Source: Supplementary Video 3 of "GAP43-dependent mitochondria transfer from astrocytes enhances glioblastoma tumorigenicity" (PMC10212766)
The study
The authors ask how glioblastoma cells and the non-malignant cells around them interact, with a focus on mitochondria, using mouse and human tumour cells in co-culture and in animal brains.

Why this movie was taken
It is the live-imaging part of the co-culture experiments. Mouse astrocytes from mito::mKate2 mice, whose mitochondria carry the red fluorescent protein mKate2 (shown in magenta), were cultured with SB28 mouse glioblastoma cells expressing GFP (green) for about 16 h before filming. No drug or knockdown is mentioned. It is a single panel, filmed on a confocal microscope with a 20x objective at 37 °C. Full-thickness z stacks were taken every 10 min; whether the frames shown are projections or single planes is not stated. The printed clock (h:min:s) runs from 0 to 3 h 50 min over 24 frames. Scale bar 75 µm. The yellow arrowheads were added to the images and mark places of interest.

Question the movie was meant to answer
What do the magenta-labelled mitochondria and the green tumour cells do over time in the shared culture, and where is the magenta signal relative to the green cells?

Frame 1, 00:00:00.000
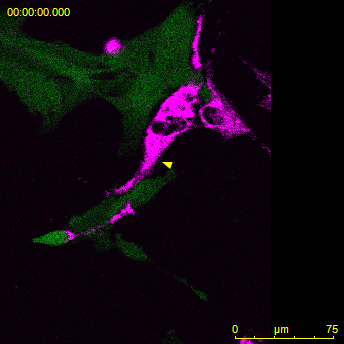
Mouse astrocytes and SB28 glioblastoma cells have shared this dish for about 16 h, and the experiment asks whether astrocyte mitochondria end up in tumour cells. Only astrocytes make mitochondrial mKate2, so mKate2 inside a GFP-filled cell would point to material of astrocyte origin. Mitochondria normally ride microtubules along astrocyte processes, supplying ATP and buffering calcium. In other co-cultures they can also pass between cells through thin actin-based bridges, vesicles or engulfment.

Two astrocytes lie side by side, their mitochondria packed around dark nuclei that exclude mKate2. The larger one sends a mitochondria-filled process past the arrowhead and along an elongated tumour cell, so the two cell types are already in close apposition. On that tumour cell's other flank, a separate mKate2-positive strand narrows to a thread and ends against a small, GFP-bright spindle cell. The strand could be an astrocyte process whose connection is out of view, a bridge, or a detached fragment. A compact mKate2 body about 13 µm wide, at the edge of a broadly spread GFP-positive area, is large enough to be a rounded astrocyte or its remnant.

Contact is clear, but transfer is not: at this resolution, mKate2 lying over or against a tumour cell cannot be told from mKate2 inside it.

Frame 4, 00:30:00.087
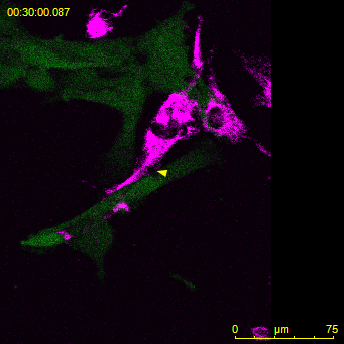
The tumour cells are crawling and reshaping quickly while the larger astrocyte holds its ground. The elongated tumour cell pushes its front about 35–40 µm along beneath the two astrocytes, fastest in the first 20 minutes, probably by actin-driven protrusion. The larger astrocyte's process stays alongside it near the arrowhead, with no clear spread of mKate2 into the GFP-filled cytoplasm. Below them, a spindle-shaped tumour cell or process disappears between 10 and 20 minutes as a fan-shaped GFP area appears beside it, probably a rapid retraction that left the distal piece behind.

On the tumour cell's other flank, the mKate2 thread thins and breaks up, leaving one patch there and another at the bright spindle cell. Stretching and rupture, mitochondria leaving the thread, or loss from focus could explain this; delivery is not shown.

The compact mKate2 body moves nearly 20 µm, enlarges and puts out a branched process, so it is probably a living cell rather than a remnant.

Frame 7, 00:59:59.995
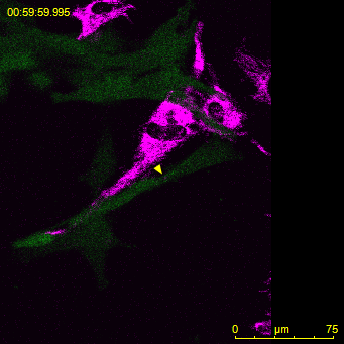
The tumour cells are wedging in between the astrocytes. The broad GFP-positive area drops its downward arm within 10 minutes, leaving a faint separate piece. Meanwhile GFP-positive cytoplasm extends step by step through the gap between the two astrocytes, ending along the smaller one's lower edge. This looks like retraction on one side with actin-driven protrusion on the other. The overlap of GFP and mKate2 there probably reflects cells lying over each other.

At the arrowhead, a faint mKate2 wisp lies beside the larger astrocyte's process, and by 50 minutes a speck sits at the elongated tumour cell's narrowed edge. This could be a fine astrocyte extension or released mitochondria reaching the tumour cell, but it is faint and entry is not shown.

The flank patch slides across the elongated tumour cell: at 40 minutes it lies over that cell's GFP, and by 50 minutes it is continuous with the tip of the larger astrocyte's process. The patch was therefore most likely part of that process, passing over or under the tumour cell, rather than a delivered fragment. The patch at the spindle cell persists, stretches to about 15 µm and shifts along with that cell, so it is either attached or internalised.

The formerly compact cell flattens around a dark nucleus, confirming an intact, spreading astrocyte. A faint mKate2 patch beside its lower tip overlaps a tumour cell.

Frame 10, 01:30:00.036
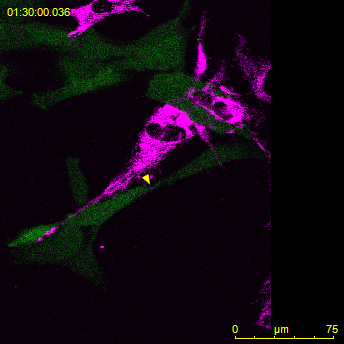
A single tumour cell is now squeezing between the two astrocytes, which corrects my reading of the broad GFP-positive area as one unit: its leading lobe pulls free of its neighbours, the trailing point retracts by 90 minutes, and the band in the gap widens as the smaller astrocyte's nucleus shifts about 6 µm away. The share of that band carrying mKate2 speckle falls by about half between 70 and 90 minutes, which favours overlap over uptake.

The larger astrocyte sprouts a new mitochondria-bearing process, about 35 µm long by 90 minutes, that crosses the elongated tumour cell. From 70 minutes its older process runs on as a nearly continuous, beaded mKate2 thread to the patch on the bright spindle cell, so that patch is probably the tip of this astrocyte process rather than material inside the tumour cell.

The marked speck travels about 12 µm rearward along the elongated cell while that cell's front advances, most of it between 70 and 80 minutes; surface drift or internal transport could explain this. Another mKate2 speck appears abruptly at a tumour-cell edge at 70 minutes, shifts about 4 µm in the next ten, then stays still as the edge withdraws, so it is probably extracellular debris.

The faint mKate2 patch beside the newly spread astrocyte's tip persists over its tumour neighbour, most simply a thin astrocyte edge beneath or above it.

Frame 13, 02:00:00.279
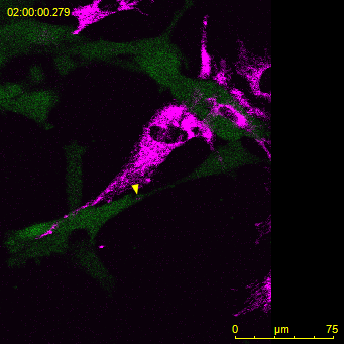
The tumour cell in the gap completes its squeeze and hauls its body across the smaller astrocyte: its rear lobe slides in, GFP spreads on both sides of the astrocyte, and that astrocyte's nucleus narrows, probably from compression or shifting overlap. A second tumour cell regains contact behind it. Faint mKate2 speckle persists over the migrating body, as expected from overlap. Elsewhere, another tumour cell withdraws one end about 50 µm, mostly within ten minutes, consistent with adhesion release and contractile recoil.

A second candidate for transferred material appears beside the newly spread astrocyte. The faint, diffuse mKate2 patch that lay against that astrocyte's tip separates from it within a GFP-positive area: the gap is about 6 µm at 1:40, 12 µm at 1:50 and 22 µm at 2:00. It could be astrocyte material carried in or on the tumour cell, or an out-of-focus astrocyte process lying across it.

The larger astrocyte's beaded mKate2 thread still reaches the patch at the spindle cell, supporting an astrocyte process tip there. Its newer process thins and partly withdraws.

The elongated tumour cell draws out into two bodies joined by a fine tether, either one stretched cell or two separating. The marked speck moves another 13 µm rearward with the receding shoulder, so passive carriage by the tumour cell now looks likelier than internal transport; whether it is inside remains unresolved.

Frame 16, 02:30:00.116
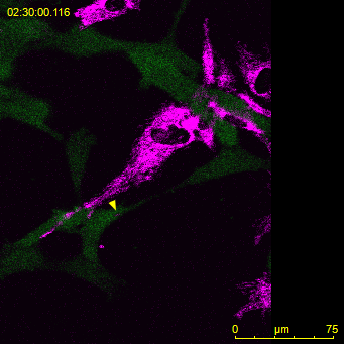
The elongated tumour cell keeps pulling apart: its two bodies stay joined only by a faint, interrupted tether, and the rear body contracts toward the tumour cells below. The marked mKate2 speck moves about 20 µm rearward in steady steps, staying at the shoulder where the tether meets that body. This further supports carriage by the tumour cell, as internalised or surface-bound material, though the frames do not separate the two.

The larger astrocyte's process thickens with mKate2, probably as mitochondria or cytoplasm advance into it, and sprouts a short branch over the tumour cell. The patch at its tip barely moves while the spindle tumour cell reshapes and loses its bright GFP, so it is most likely the astrocyte's own.

In the gap, the tumour lobe below the smaller astrocyte shrinks and that astrocyte's nucleus narrows further, while another tumour cell follows in from behind. The faint mKate2 speckle stays nearly in place, favouring overlap over uptake.

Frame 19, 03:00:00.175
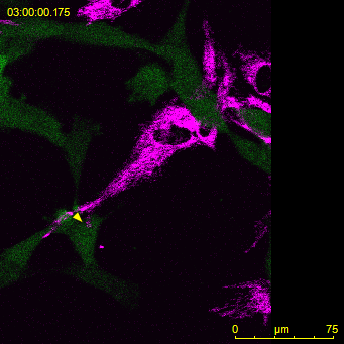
The elongated tumour cell's tether gives way, or thins below detection, by 2:40, and its two parts recoil in opposite directions. The front part draws in toward the tumour lobe below the smaller astrocyte, while the rear shoulder shortens. Both remain intact, favouring two separating cells, though a split cell is not excluded.

The marked speck moves with the rear shoulder, about 14, 9 and then 4 µm per interval. This slowing fits tension release and passive carriage rather than motor transport. At 2:40 GFP surrounds it in the image and it is separate from the larger astrocyte's short branch; by 3:00 a brighter, elongated mKate2 cluster lies there, close to that branch. The speck's identity is therefore uncertain at this point, and uptake remains unproven.

In the gap, the tumour mass divides into a ragged, rounded lobe and a band continuing between the astrocytes. The mKate2 speckle hardly moves, again suggesting overlap. The smaller astrocyte's mitochondria become continuous with a strand above by 3:00, probably a process extending or coming into view, and its dark nucleus, hardly resolvable at 2:40–2:50, begins to widen again. The larger astrocyte's process tip holds its position, supporting its attachment to that astrocyte.

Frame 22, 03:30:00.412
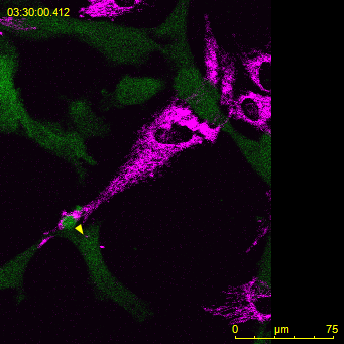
The tumour cell lying across the smaller astrocyte slides off it. As GFP withdraws toward the tumour lobe below, mostly in the first 10–20 minutes, that astrocyte's nucleus rounds out and mitochondria re-form a ring around it. This quick recovery suggests the earlier narrowing was reversible compression or overlap. The tumour cell still in the gap compacts, while the faint mKate2 over it stays put, again favouring overlap. The rounded lobe smooths and moves away, probably as a separate cell.

At the larger astrocyte's process, a tumour cell above lets go by 3:20 and its thin arm recoils, leaving a small GFP-positive nub on the process, probably a torn-off adhesive tip. Beside it a GFP-bright knob, nearly 10 µm wide, condenses by 3:10 with mKate2 overlapping it, and by 3:30 mKate2 is about three times stronger around its rim than over its centre. The process may be draped over it or beginning to enclose it; transfer is not shown. GFP withdraws from the process's far tip, whose mKate2 stays, as expected of astrocyte material.

The rear tumour body lengthens away from the junction, and the marked speck follows about 10 µm. At 3:20–3:30 it is again a distinct point inside the body's GFP outline, clear of the astrocyte's branch. That makes carriage by the tumour cell likely, but inside and on the surface look the same here.

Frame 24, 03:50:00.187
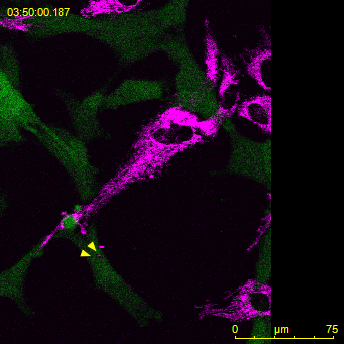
The rear tumour body pulls farther from the junction, stretching its link to it into a narrow neck. The marked mKate2 moves with its shoulder, about 5 then 13 µm, while the mKate2 speck outside stays put, so this is not stage drift. Two faint specks are now marked about 5 µm apart within the GFP outline, either one cluster separating or a second entering focus. Carriage by the tumour cell is the best reading, and astrocyte-derived material inside it is plausible, but entry was never seen and surface attachment remains possible.

The larger astrocyte extends a mitochondria-bearing branch about 10 µm toward that neck, while its mKate2 still borders the GFP-bright knob, with no further enclosure. Its far process tip now lies almost free of GFP and keeps its mKate2, so that patch was the astrocyte's own. The tumour cell that recoiled above pushes back about 18 µm, ending beside the astrocyte's process near the GFP-positive nub it left behind, so a broken contact can be nearly or fully restored within 20–30 minutes.

Near the gap, a dark nucleus rimmed by mKate2 appears below the strand, so I now read that strand as probably a separate astrocyte rather than the smaller one's process.

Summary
Astrocytes stay largely anchored and probe with mitochondria-bearing processes, while SB28 tumour cells crawl, stretch and recoil around them. At the start, the larger astrocyte's process already lies along an elongated tumour cell. A separate-looking mKate2 patch on that cell's flank joins the process by 0:50, and from 1:10 the process runs as a beaded thread to the tumour-cell junction; its tip stays in place when tumour cytoplasm withdraws by 3:50. Over the first two hours, another tumour cell squeezes between the two astrocytes and across the smaller one, whose nucleus narrows until about 2:50 and is round by about 3:10–3:20 as the tumour cell slides off. A compact mKate2-positive cell spreads out as a living astrocyte by 1:00.

The elongated tumour cell draws into two bodies by 2:00, and their tether breaks or fades by 2:40. A faint mKate2 speck seen at its edge from 0:50 travels rearward with the rear body's shoulder, probably as passive cargo. It is surrounded by GFP in the image at 2:40, is confused with an astrocyte branch around 3:00–3:10, and is distinct within the GFP outline again by 3:30. By 3:50 two specks lie there.

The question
The movie answers this partly. Nearly all mKate2 stays in astrocyte bodies and processes, beside or overlapping tumour cells, while the tumour cells move and make and break contact. The best candidate for transferred material is the marked speck: at the tumour-cell edge at 1:00, moving with its shoulder at 2:00, and within the GFP outline from 3:30 to 3:50. Movement with the tumour cell, while a nearby mKate2 particle stays still, makes astrocyte-derived material in or on that cell plausible. A second, unmarked candidate is a diffuse mKate2 patch over another tumour cell, which separates from the spreading astrocyte's tip by about 22 µm at 2:00 and fades by 2:20. Entry is never seen, the marked track is ambiguous around 3:00–3:10, and without depth views surface attachment or overlap cannot be excluded. Mitochondrial function is not tested.

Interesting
First, the smaller astrocyte's nucleus narrows under a migrating tumour cell and rounds within 10–20 minutes as that cell slides off. This could be elastic compression that also displaces mitochondria; moderately sure, since overlap or rotation could mimic it. Nuclear and membrane labels with z reconstructions, plus myosin inhibition, would test it.

Second, a GFP-bright knob condenses by 3:10 and mKate2 concentrates around its rim by 3:30, next to a GFP-positive nub left by a recoiling tumour arm. Tumour material may be left on, or being enclosed by, the astrocyte, the reverse of the expected transfer; or the knob is simply a retracted end beneath a process. Low confidence. An astrocyte membrane dye, a lysosome marker and electron microscopy of the same site would distinguish them.

Third, the diffuse mKate2 patch that leaves the spreading astrocyte's tip between 1:40 and 2:00 could be mitochondria carried off by a tumour cell without any visible bridge, or a thin, out-of-focus astrocyte process. Low confidence, because it is faint. Z reconstructions at higher magnification, an astrocyte membrane label and a tumour mitochondrial label would separate these. The bright particle that appears at 1:10 and then stays fixed while tumour edges pass is more likely debris than a source of mitochondria.

